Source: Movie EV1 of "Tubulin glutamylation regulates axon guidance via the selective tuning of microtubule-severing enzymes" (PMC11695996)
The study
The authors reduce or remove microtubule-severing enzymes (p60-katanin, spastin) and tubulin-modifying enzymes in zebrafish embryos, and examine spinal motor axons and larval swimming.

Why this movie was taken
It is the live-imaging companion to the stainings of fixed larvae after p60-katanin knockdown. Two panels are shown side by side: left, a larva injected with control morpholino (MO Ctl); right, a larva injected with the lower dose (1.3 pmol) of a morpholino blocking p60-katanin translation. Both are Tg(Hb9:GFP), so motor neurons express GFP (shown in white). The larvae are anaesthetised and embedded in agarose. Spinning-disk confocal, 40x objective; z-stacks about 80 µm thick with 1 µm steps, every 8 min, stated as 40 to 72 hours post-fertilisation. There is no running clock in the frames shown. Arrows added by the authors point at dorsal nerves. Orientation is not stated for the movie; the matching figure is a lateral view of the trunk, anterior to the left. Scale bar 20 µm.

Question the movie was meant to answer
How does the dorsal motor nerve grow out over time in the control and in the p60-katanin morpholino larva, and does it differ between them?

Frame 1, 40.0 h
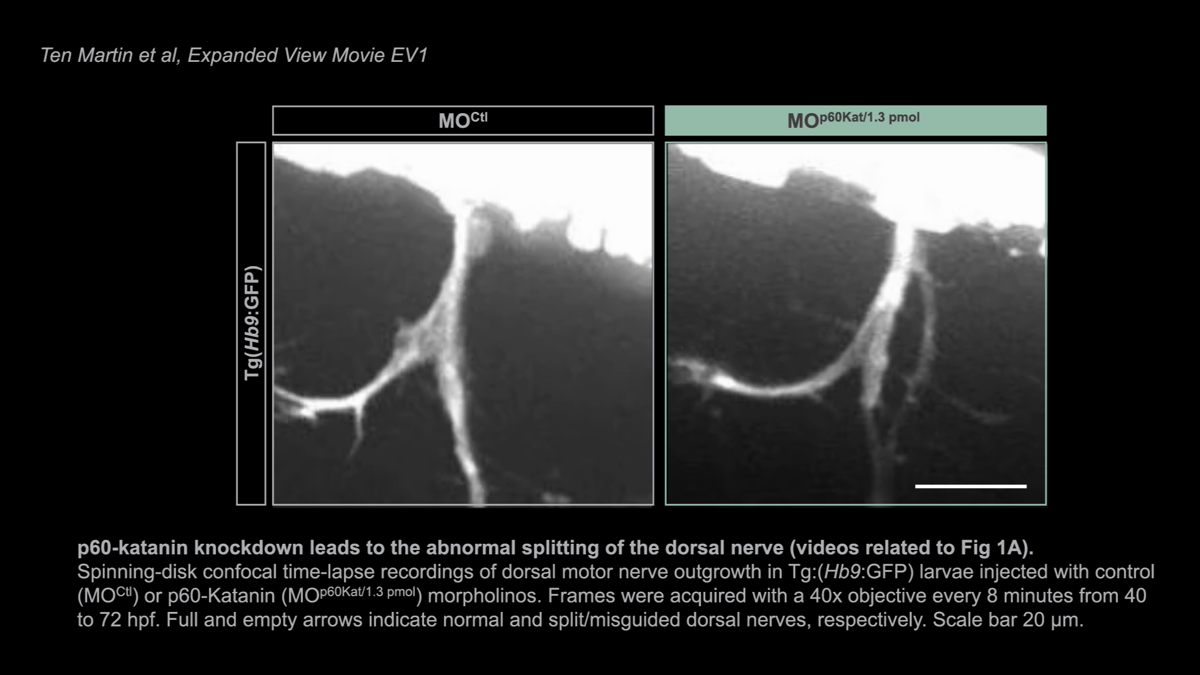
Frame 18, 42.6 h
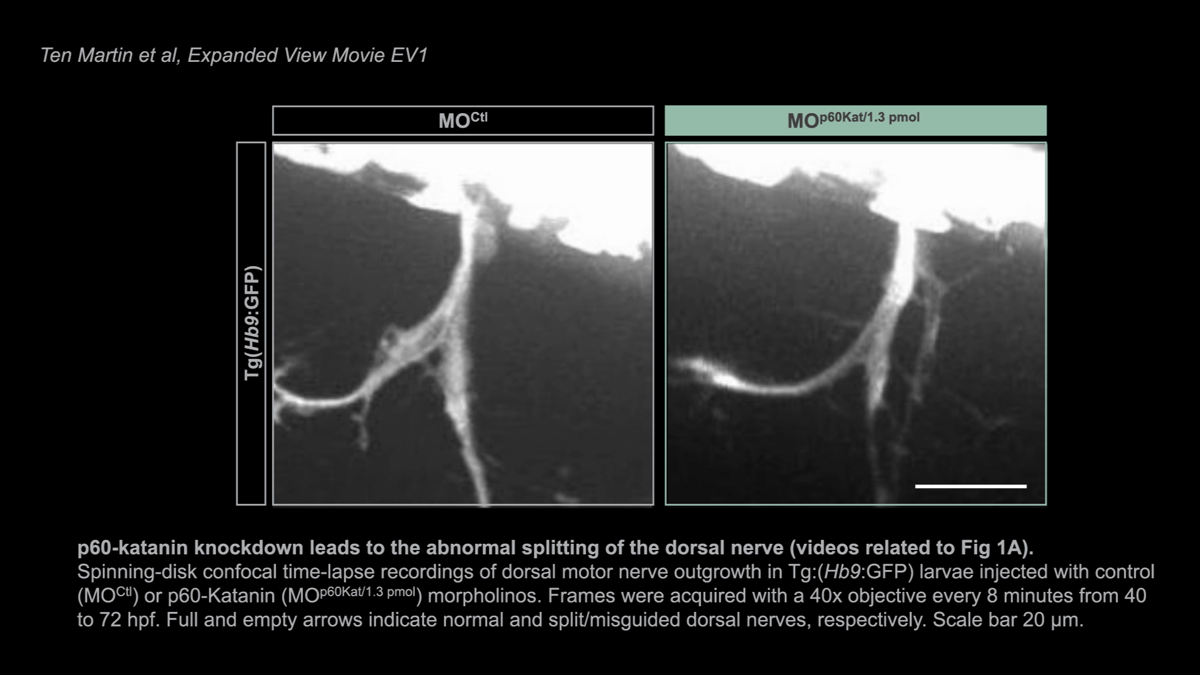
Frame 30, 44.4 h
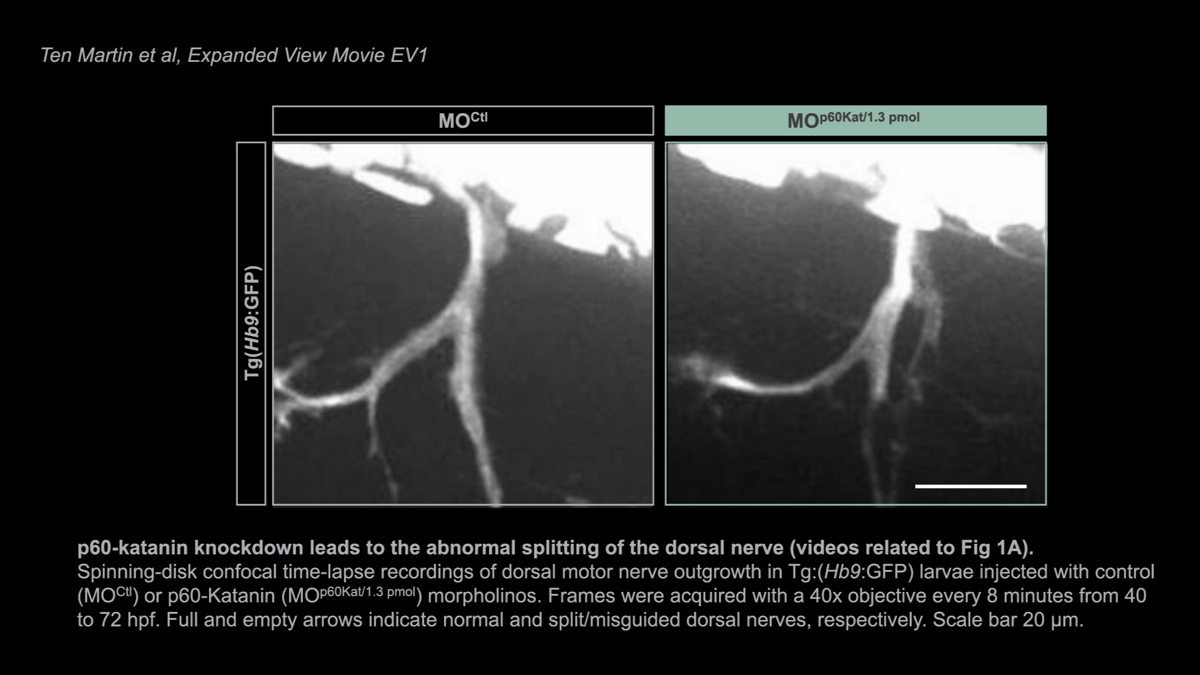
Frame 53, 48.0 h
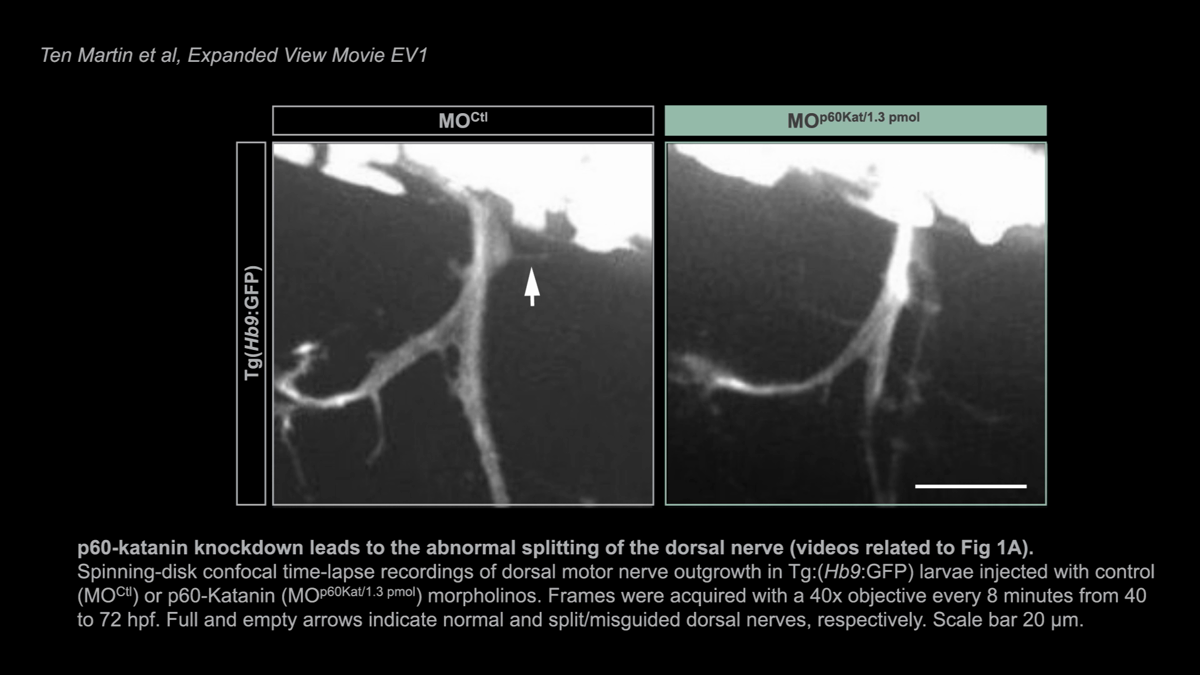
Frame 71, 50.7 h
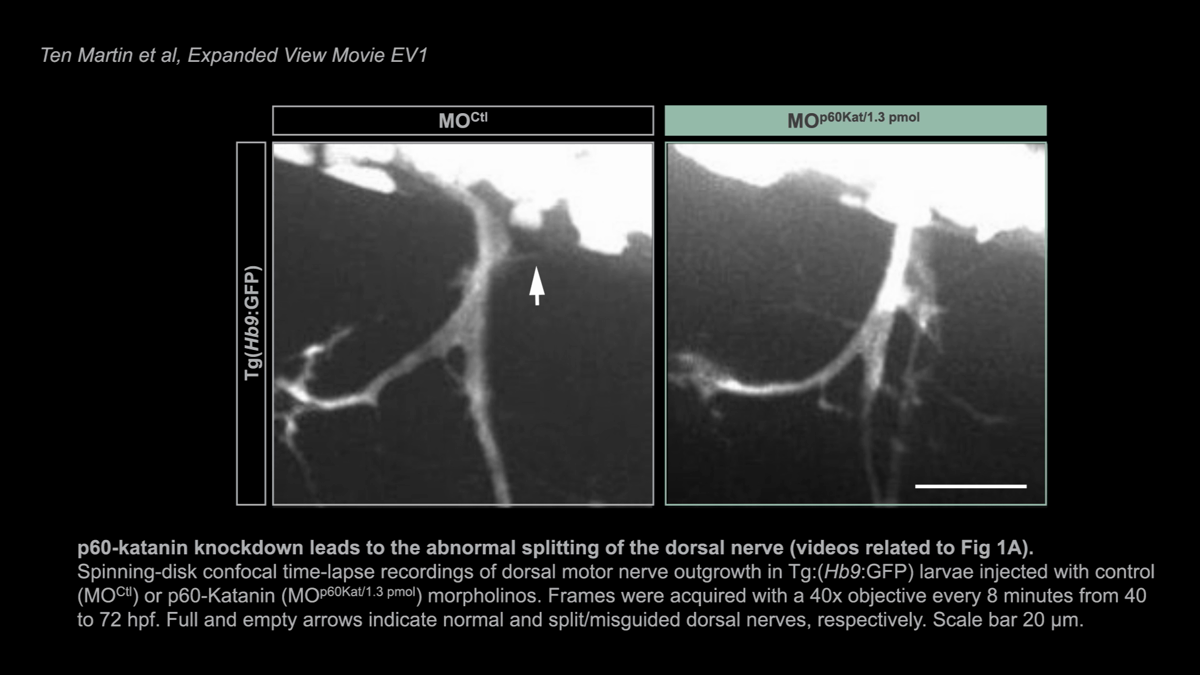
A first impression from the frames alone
Axons beside the morphant root are loosely bundled about 14 nominal hours before the marked split, and the abnormal dorsal branches grow from the same place. Frames: a thin fascicle runs apart from the root from 40.0 h. Its half nearest the cord broadens at about 44 h, becomes a spiky knob by 50.7 h, and both arrowed branches later leave this region. The outer half stays a thin strand. The control has no comparable separate fascicle. Inference: the dorsal defect may begin as failure to join or stay within the root, before any turning decision, so the marked split would be a late result. Continuity of tissue does not prove that the same axons are involved, and segments vary.

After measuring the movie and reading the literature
Detached motor strand precedes the split dorsal nerve
In the single katanin-depleted fish segment filmed closely, a strand of motor-neuron material already runs several micrometres apart from the nerve root at the start of the movie, and two abnormal dorsal branches later grow from its upper end, whereas in the single control segment the matching material lies against the root and gives one nerve.

What could not be tested comes first. The claim that loose bundling causes the split needs many segments at about 40 h, axon identity, depth and rescue. None is available. The only other movie of roots, EV2, shows no dorsal-side strand; about two of three morphant roots have side strands on the rostral side, against none of about three controls, at low resolution.

What is seen is one morphant and one control segment. In the morphant a strand runs 6-8 um beside the root from the first image. In matched windows a ridge detector finds it in 18-20 of 20 images at six rows, and in 15 of 20 nearest the cord. The control gives 0 of 20 at six rows; its 2 and 6 hits at two other rows fit the bulge edge and the normal fork. These counts show that the strand is real in this segment, not that it is common. Drift is under a pixel in the morphant.

The first reading needs two corrections. The upper part does not simply broaden: the thick sleeve first shortens toward the cord, by 7-8 um at three thresholds but 2.6 um at a fourth, and an earlier tracker was too unstable to show it. The thin outer strand holds its brightness, which argues against bleaching. The knob then forms, though part of its jump at frame 71 is global brightness. And the control is not empty there: a bulge lies against its root from frame 1 and gives the normal dorsal nerve. Both morphant branches leave the knob.

My inference, at about 0.4, is that sleeve and bulge are the same dorsal group, attached in the control and on a separate track in the morphant. Rivals remain: an ordinary ventral strand, since several are visible in fixed controls and primary ventral axons overbranch here; or an ectopic exit, which the paper scores in 10% of such larvae.

The lead time is uncertain: with 106-107 distinct images at 8 min it is about 6.5 h, not 14 h.

The source reports the dorsal split, ectopic exits and defasciculation; its fixed figures (1, 3, 4, 6, EV1) show the 72 h end state, including split strands beside mutant roots. EV4 stayed unopened. The passages read do not describe the early strand. Nearest outside paper opened is the spastin study, with misrouted rostral axons. What remains is an ordered sequence in one segment: a lead to score, not a mechanism.

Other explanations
1) Ordinary ventral-nerve or primary (CaP) strand beside the root, used or merely neighboured by dorsal axons. For: outer strand is stable while the sleeve shortens; CaP axons are hyperbranched in these morphants at 26 hpf; multiple GFP ventral strands below the roots are visible in fixed controls (EV1). Against: the sleeve is continuous with the later knob. About 0.25.
2) A second, ectopic exit of secondary axons from the cord, already scored by the paper (10% of MO 1.3 pmol larvae, 3% of controls); EV1 shows such a strand beside a root with the other morpholino. For: row 290 is resolved separately in 15/20 early images. Against: the strand appears to meet the root just below the cord; the cord is saturated, so the exit cannot be seen. About 0.15.
3) Segment or stage variation unrelated to katanin: n = 1 each. About 0.1, and can be combined with any of the above.
4) Projection overlap of structures at different depths (80 um stack). About 0.1.
5) Drift, bleaching or display artefact: not supported for the strand; partly true for the frame-71 brightening.

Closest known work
Nearest opened: PMC11695996 (the source). Same: dorsal split at 72 hpf, mutants, rescue, ectopic exits, word 'defasciculation'. Different: in what I read it gives no early stage. Left as new: in one segment, a separate strand before the split, its shortening, and origin of both branches at its upper end.
PMC6141775 (opened in passages): spastin knockdown by an overlapping group, same imaging; rostral axons turn caudally or overshoot ventrally and join the ventral nerve, dorsal nerves thin or missing. Similar kind of wrong-bundle error; different enzyme and nerve.
PMC3922942 (opened in passages): MiP described as dorsally projecting; no test of a ventral process.
PMC3549987 (not opened, abstract opening only): plexin A3/turnout branching.
Butler et al 2010 (not opened; cited in the source): katanin/spastin and primary axons.
Memory only: MiP axons first extend ventrally, then branch dorsally and withdraw the ventral process.

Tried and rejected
Simple broadening at 44 h: the sleeve shortens first at all four thresholds, though only 2.6 um at the lowest. Frame-71 knob as purely local growth: rejected. Fixed-threshold tip tracker from row 300: unstable, values of 300-312 already among the first images. Unequal image windows (47 against 20) in the first count: replaced by matched 20 against 20. My earlier statement that control row-320 hits coincide with sprouts: withdrawn, positions fit the normal fork. Same dorsal-side strand in EV2: not found. Eight literature searches showed no report of an early parallel strand in titles and openings; Butler 2010 and Fassier 2018 did not come up.

